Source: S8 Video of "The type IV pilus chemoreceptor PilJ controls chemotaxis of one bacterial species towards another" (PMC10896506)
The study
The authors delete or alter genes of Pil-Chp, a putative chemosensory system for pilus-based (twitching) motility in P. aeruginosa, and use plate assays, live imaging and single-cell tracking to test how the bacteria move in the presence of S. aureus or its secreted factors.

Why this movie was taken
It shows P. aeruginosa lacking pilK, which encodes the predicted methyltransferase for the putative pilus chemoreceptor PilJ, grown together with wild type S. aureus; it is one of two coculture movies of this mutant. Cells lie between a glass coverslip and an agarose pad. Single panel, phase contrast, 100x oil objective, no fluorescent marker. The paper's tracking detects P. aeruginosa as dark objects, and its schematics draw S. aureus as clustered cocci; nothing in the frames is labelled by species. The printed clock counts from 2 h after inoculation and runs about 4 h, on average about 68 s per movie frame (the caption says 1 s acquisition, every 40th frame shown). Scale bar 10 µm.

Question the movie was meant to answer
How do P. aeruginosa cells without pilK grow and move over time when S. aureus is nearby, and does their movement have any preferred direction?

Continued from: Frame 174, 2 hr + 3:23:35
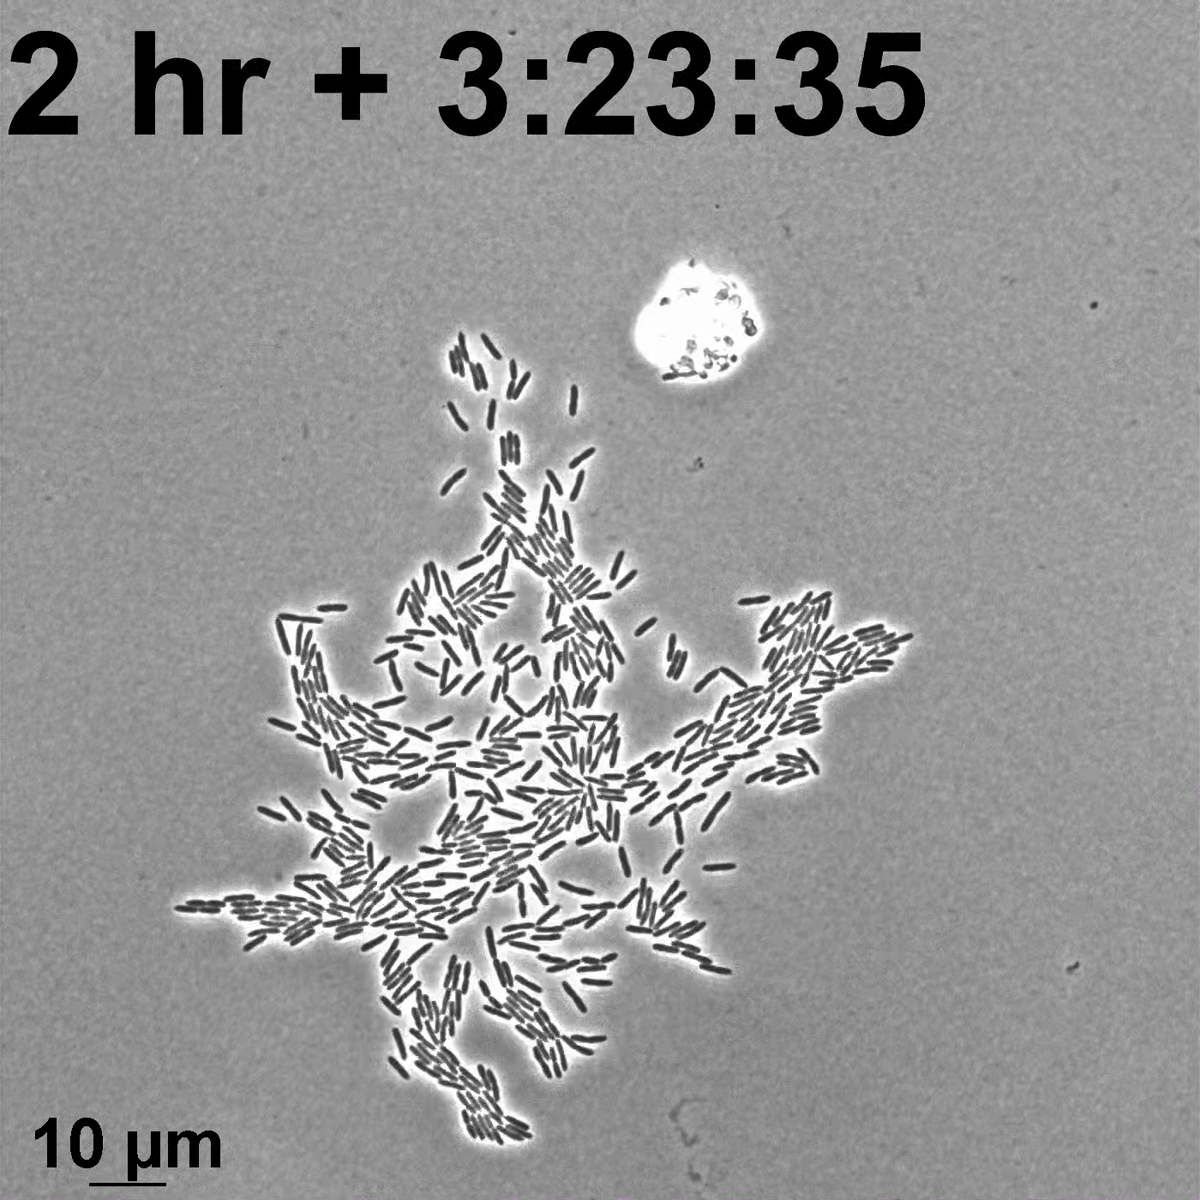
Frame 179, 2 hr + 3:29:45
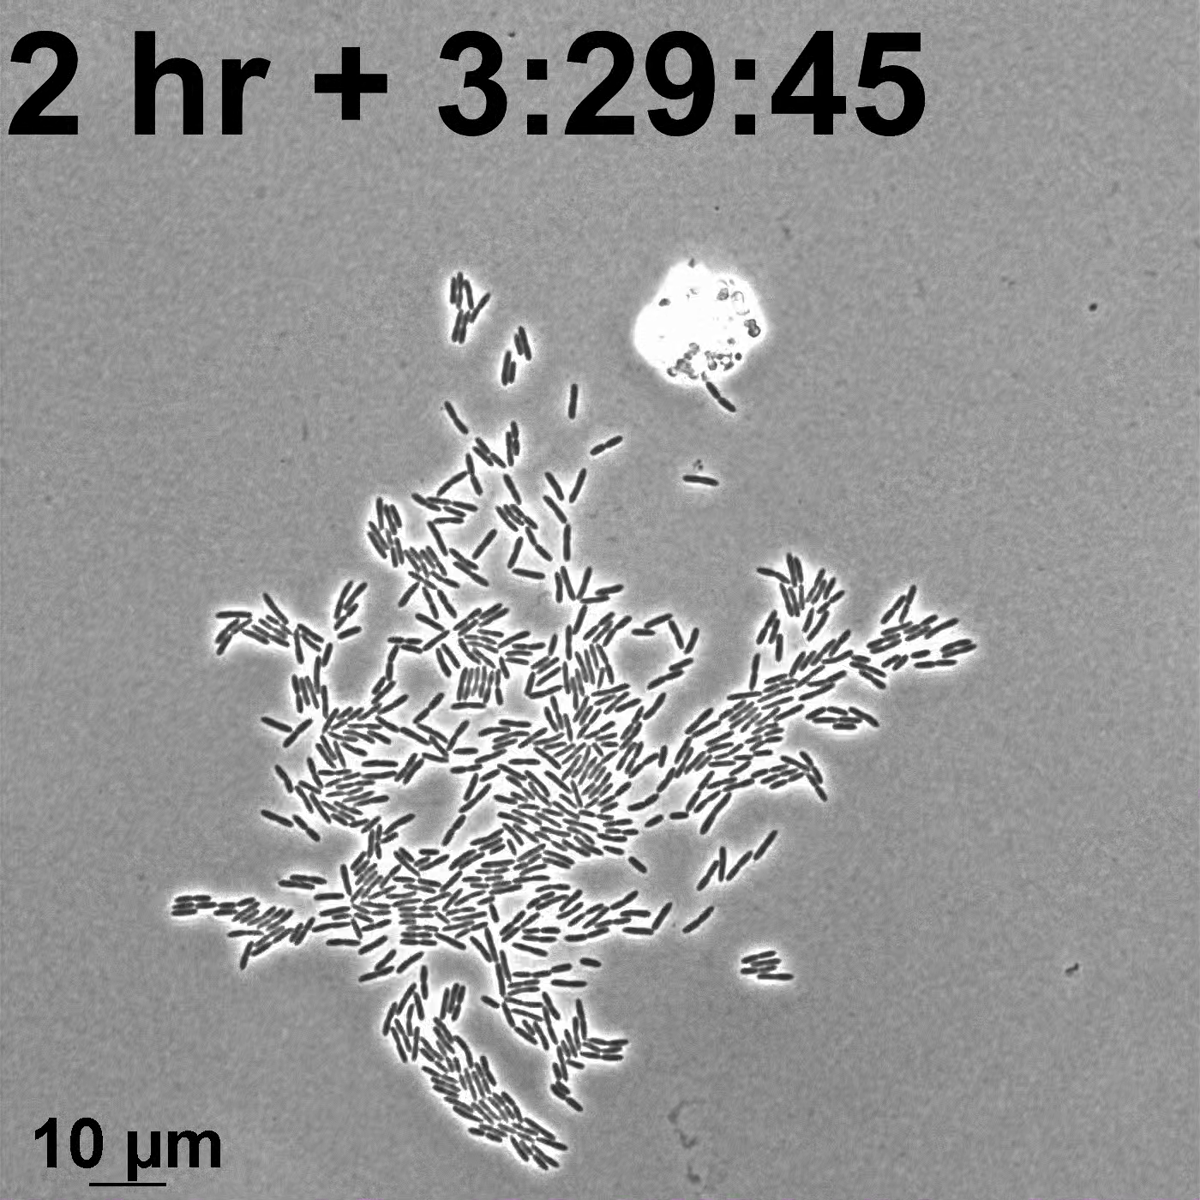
The first *pilK* rod to reach *S. aureus* stays but does not enter the cluster. Within about two minutes it swings from lying along the edge to pointing outward, with only one pole at the edge. Pilus pulls could reorient it like this. It is constricted at mid-length, so it is probably close to dividing. The cocci's cluster stays about 16 µm wide, with no clear damage.

A second single rod leaves the near arm and moves about 10 µm in four minutes, ending roughly 12 µm from the cluster. Its path partly approaches, then turns across the cluster's front. Another isolated rod nearby barely moves, and the foremost rods advance 8 µm past the flank by about 3:26, then regroup and stall.

Elsewhere the arm about 50° off the line to *S. aureus* splays into prongs and gains 9 µm, while a raft of about four rods breaks off facing away. Exploration is thus spreading on all sides. Lingering by one rod may reflect adhesion or residual sensing, and cannot establish attraction.

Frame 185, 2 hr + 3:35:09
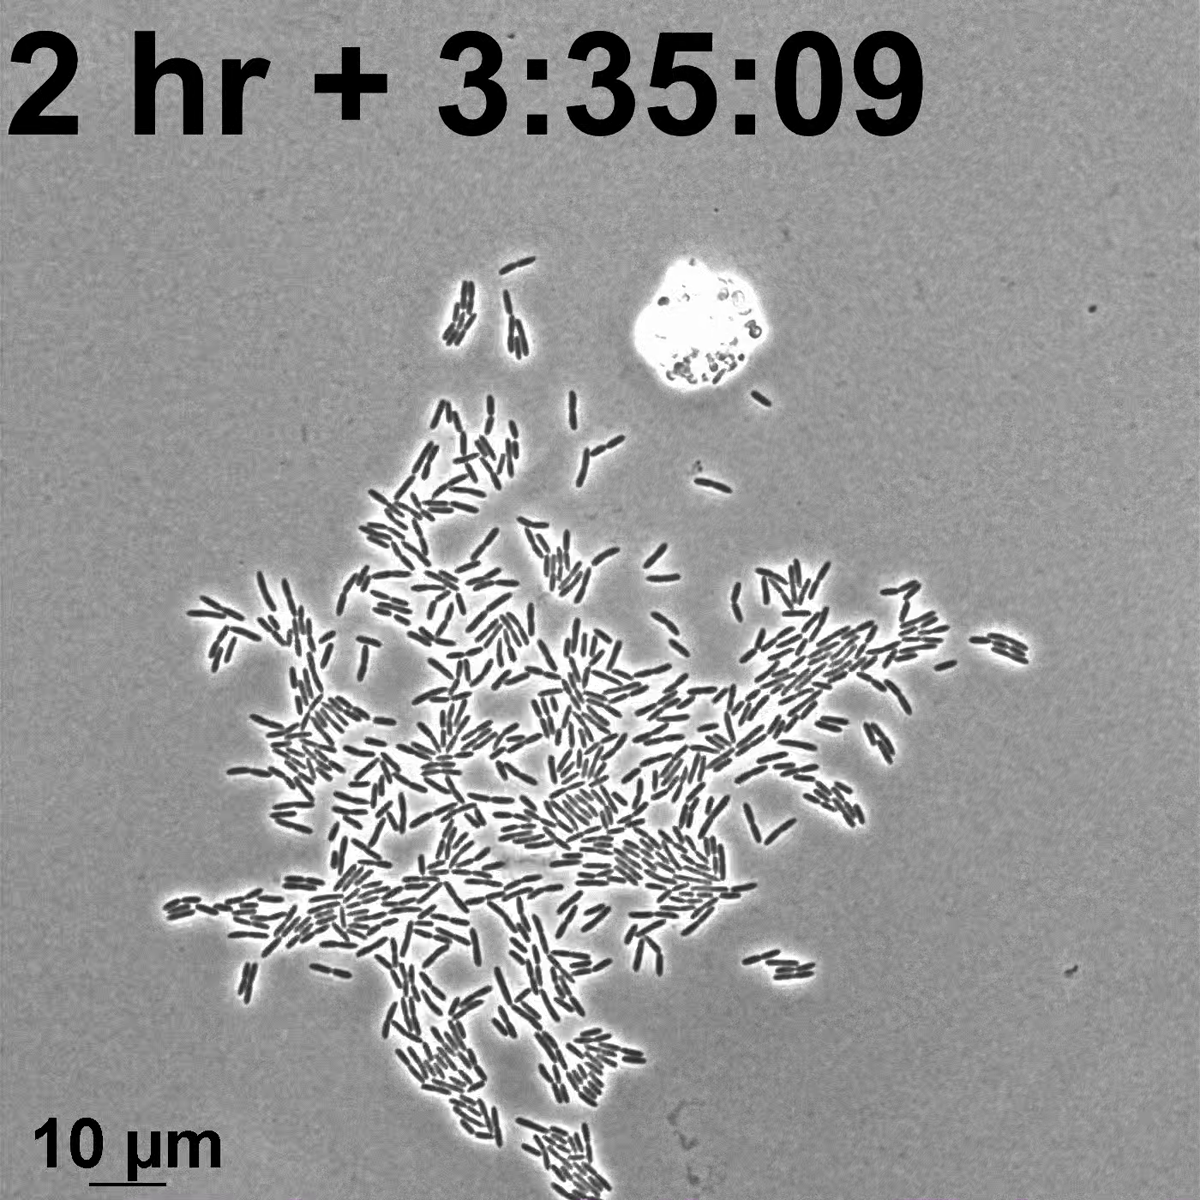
The first visiting *pilK* rod has apparently divided at the *S. aureus* cluster, and its daughters then behave differently. Between about 3:30:30 and 3:31:15 the constricted rod is replaced by a free rod roughly half as long, which moves about 5 µm along the cluster's flank and ends about 3 µm off its edge. A similarly short rod now lies within the cluster's bright rim, probably the sister; it may be wedged among the outer cocci or lying over or under them. So this lineage can leave as well as stay. The second single rod shifts only about 2 µm, with no approach.

Elsewhere twitching keeps remodelling the network. Interior rods change neighbours between frames, faster than growth allows, and a broad fan builds up on the side facing away from *S. aureus*. A raft of about four rods breaks from the outer-bend arm and gains some 7 µm, while another splits from the far end. With so many headings, one lineage's contact still does not demonstrate attraction. The cluster itself is essentially unchanged.

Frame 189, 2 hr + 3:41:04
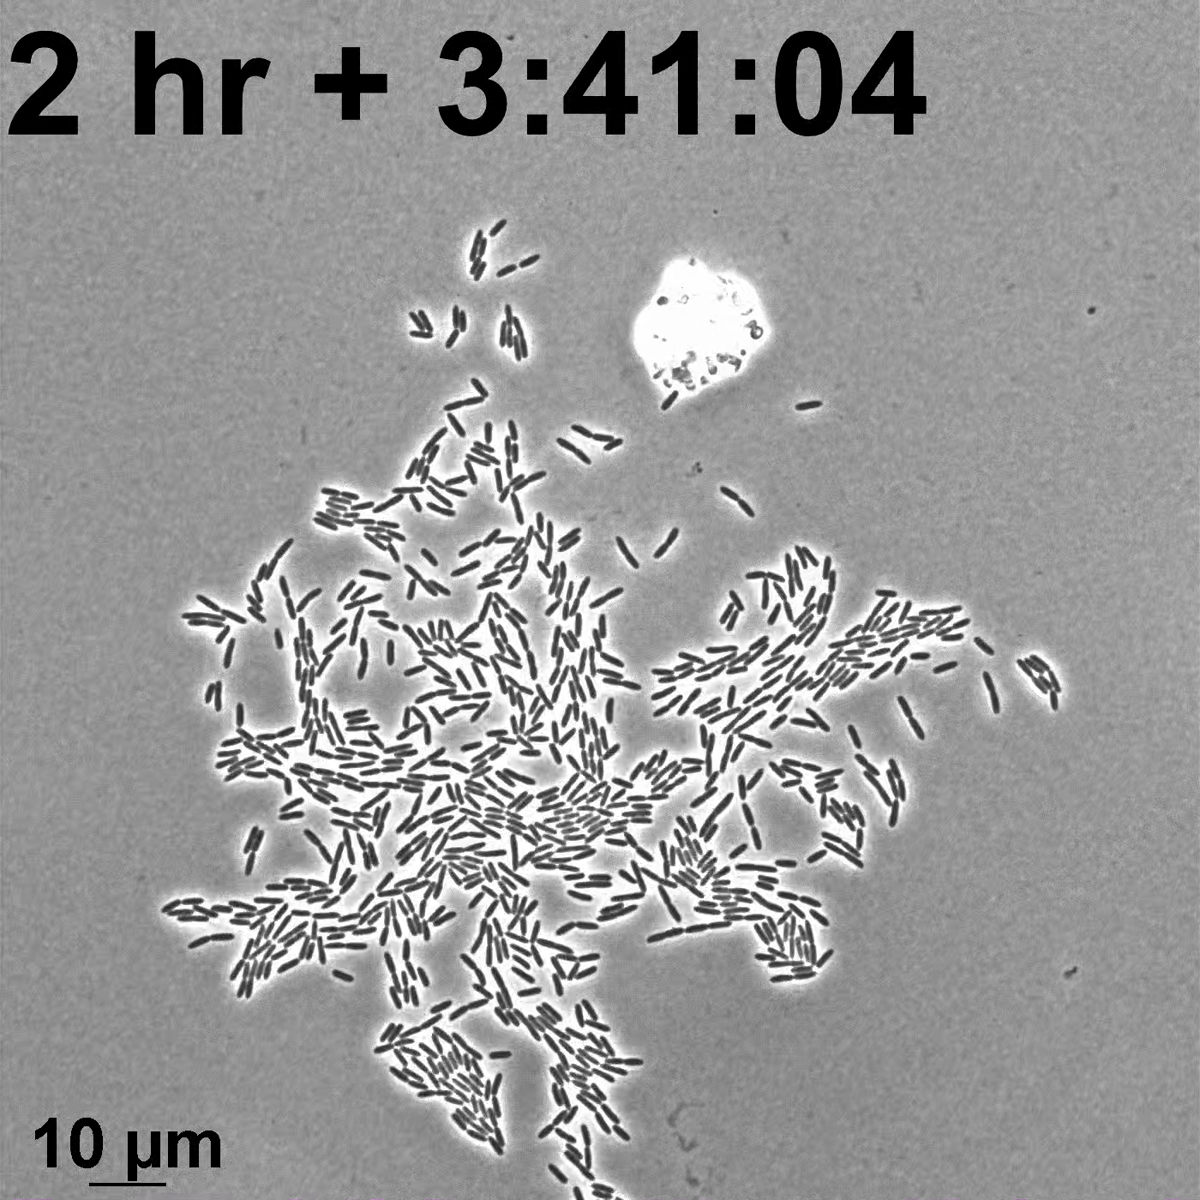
*P. aeruginosa* without PilK now probably has two rods at *S. aureus*, one of them an independent arrival. A short rod touches the near edge end-on, and a second rod-shaped body lies about 3 µm away, just inside the bright rim. One is probably the sister rod, which has slid along the near edge by 3:37:30 and left its earlier site. The other probably came from the small chain just outside: a short rod stands between chain and cluster at 3:37:30, and the chain later seems one member short. Which rod is which cannot be followed across the next three and a half minutes.

Other neighbours do not converge. The free daughter sits almost still until 3:37:30, then moves about 6 µm farther out, while the long single rod nearby shifts about 4 µm away. Contact therefore does not hold every rod.

Pilus pulls and contacts keep remodelling the network. Interior rods line up into a stream on the near side, pointing wide of *S. aureus*, while the fan facing away catches up with a detached raft and absorbs it. The outer-bend raft moves another 7 µm outward. Repeated contacts could reflect weak sensing or simply more rods exploring nearby. The cluster shows no clear growth or damage.

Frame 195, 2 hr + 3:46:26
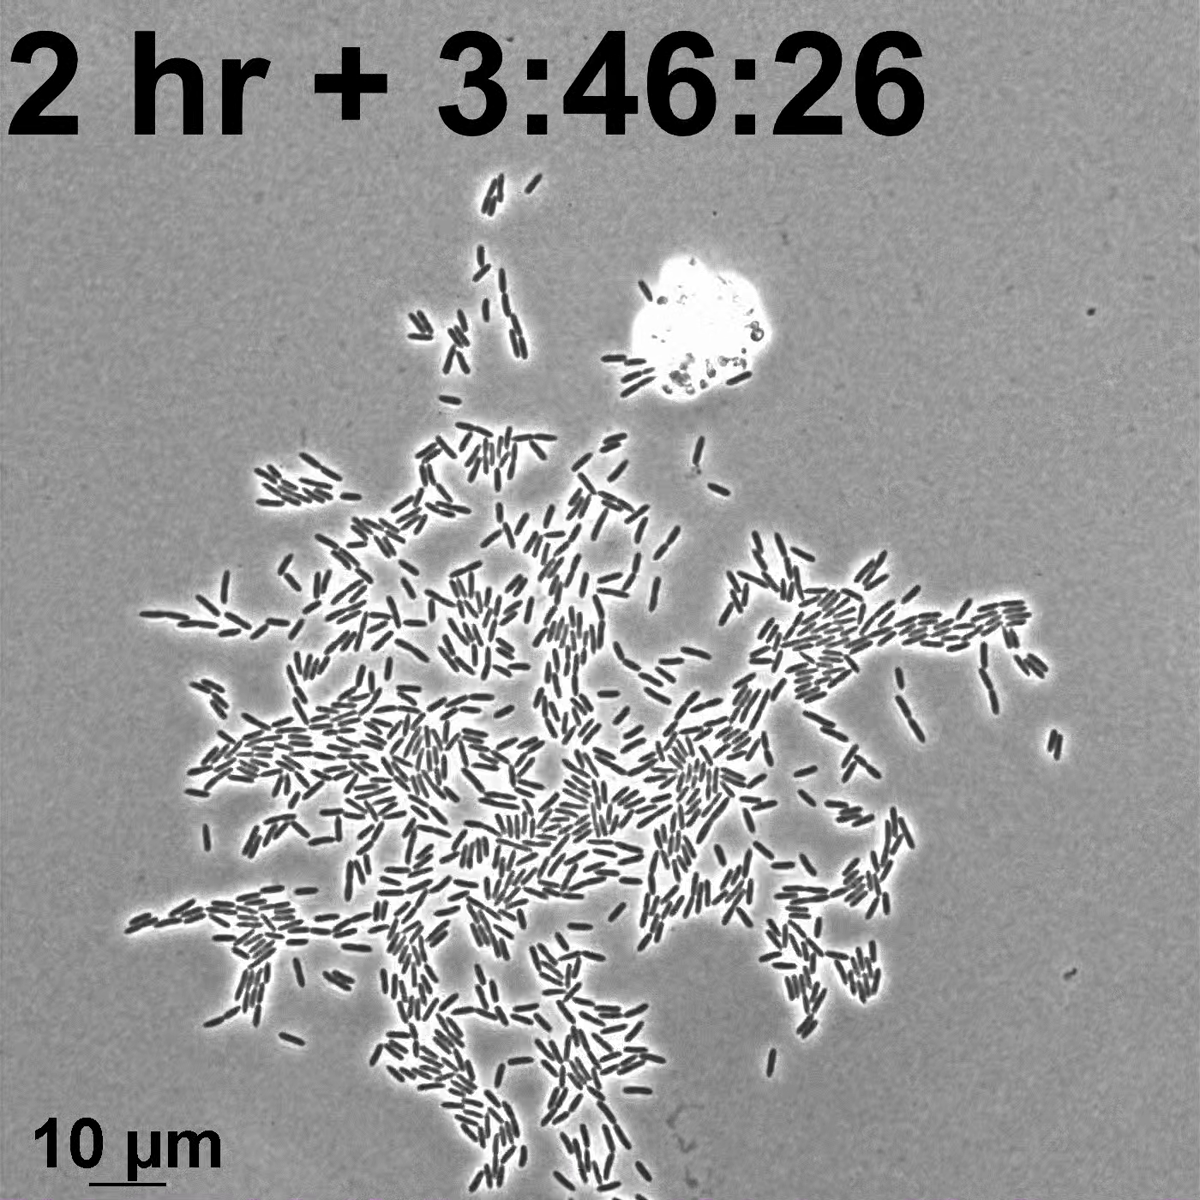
Rods of the *pilK* mutant are now converging on *S. aureus*, the strongest hint so far of residual attraction. About eight touch the cluster, up from one or two, and most arrive after 3:44:54, within about 90 seconds. About five sit on the near flank with a pole pointing inward. The small chain just outside supplied only one or two of them, because its last pair has not moved since 3:44:08. Some arrivals probably came from farther off: two rods joined end to end about 14 µm from the flank vanish in the same 90 seconds. Two single rods beside that pair instead join a raft farther from *S. aureus*, so not every neighbour converges. The free daughter, after drifting away, apparently turns back and covers roughly 9 µm to lie along the edge, so earlier departures need not mean indifference.

Growth cannot explain such speed, so type IV pili are probably pulling. Weak sensing close to *S. aureus*, where secreted factors should be concentrated, could guide these rods; chance encounters plus adhesion remain possible.

Farther out, movement still spreads: the outer-bend arm gains about 9 µm, the foremost rods pass farther beyond the flank, and other prongs extend away. The cluster keeps its size, and the bright rim hides whether any rod has penetrated it.

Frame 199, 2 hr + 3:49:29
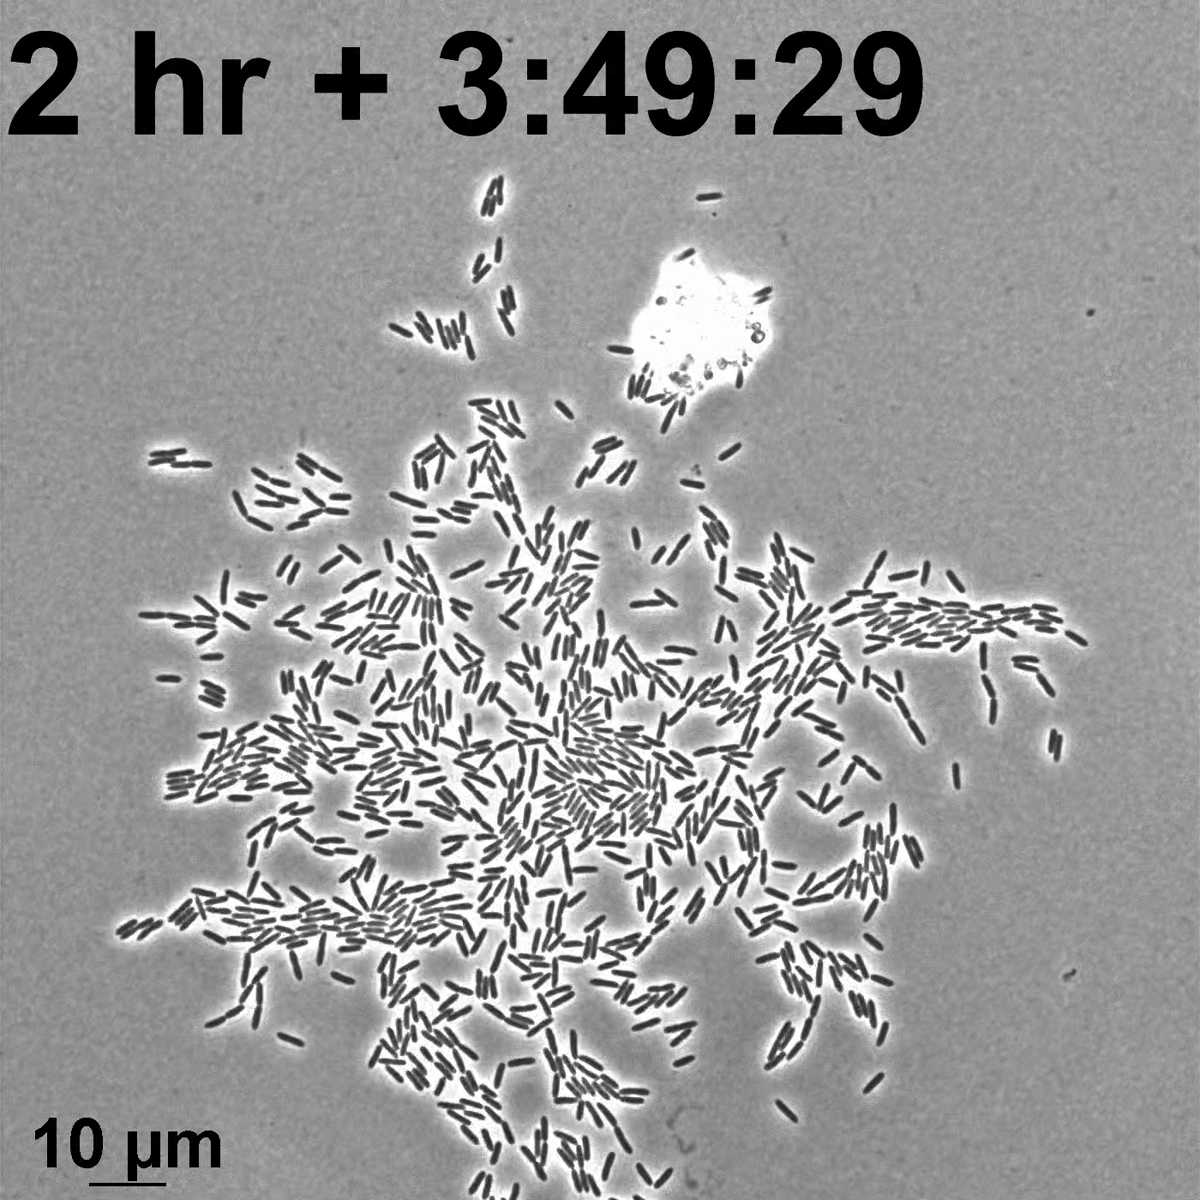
The *pilK* mutant's rods keep gathering on *S. aureus*, and they now move around the cluster rather than just stopping at its near side. About a dozen touch it, up from eight, and several sit on flanks with no earlier contact. The rod on the side flank, probably the free daughter, slides some 12 µm along the rim to the far side, where a short companion now lies. Another shifts around the top within 46 seconds. Contacts also turn over: near-flank rods change places, and a lone rod lies several µm off the edge. Adhesion is therefore loose, and pilus pulls probably keep rods moving along the surface.

One of the foremost rods, which had passed beyond the flank, turns and travels about 23 µm in three minutes across the cluster's far side, staying roughly 7 µm away. That curved path fits weak sensing, but one rod cannot establish it.

Elsewhere spreading continues: a small raft moves over 10 µm sideways, an arm on the opposite flank gains about 6 µm, and interior streams merge into a dense patch.

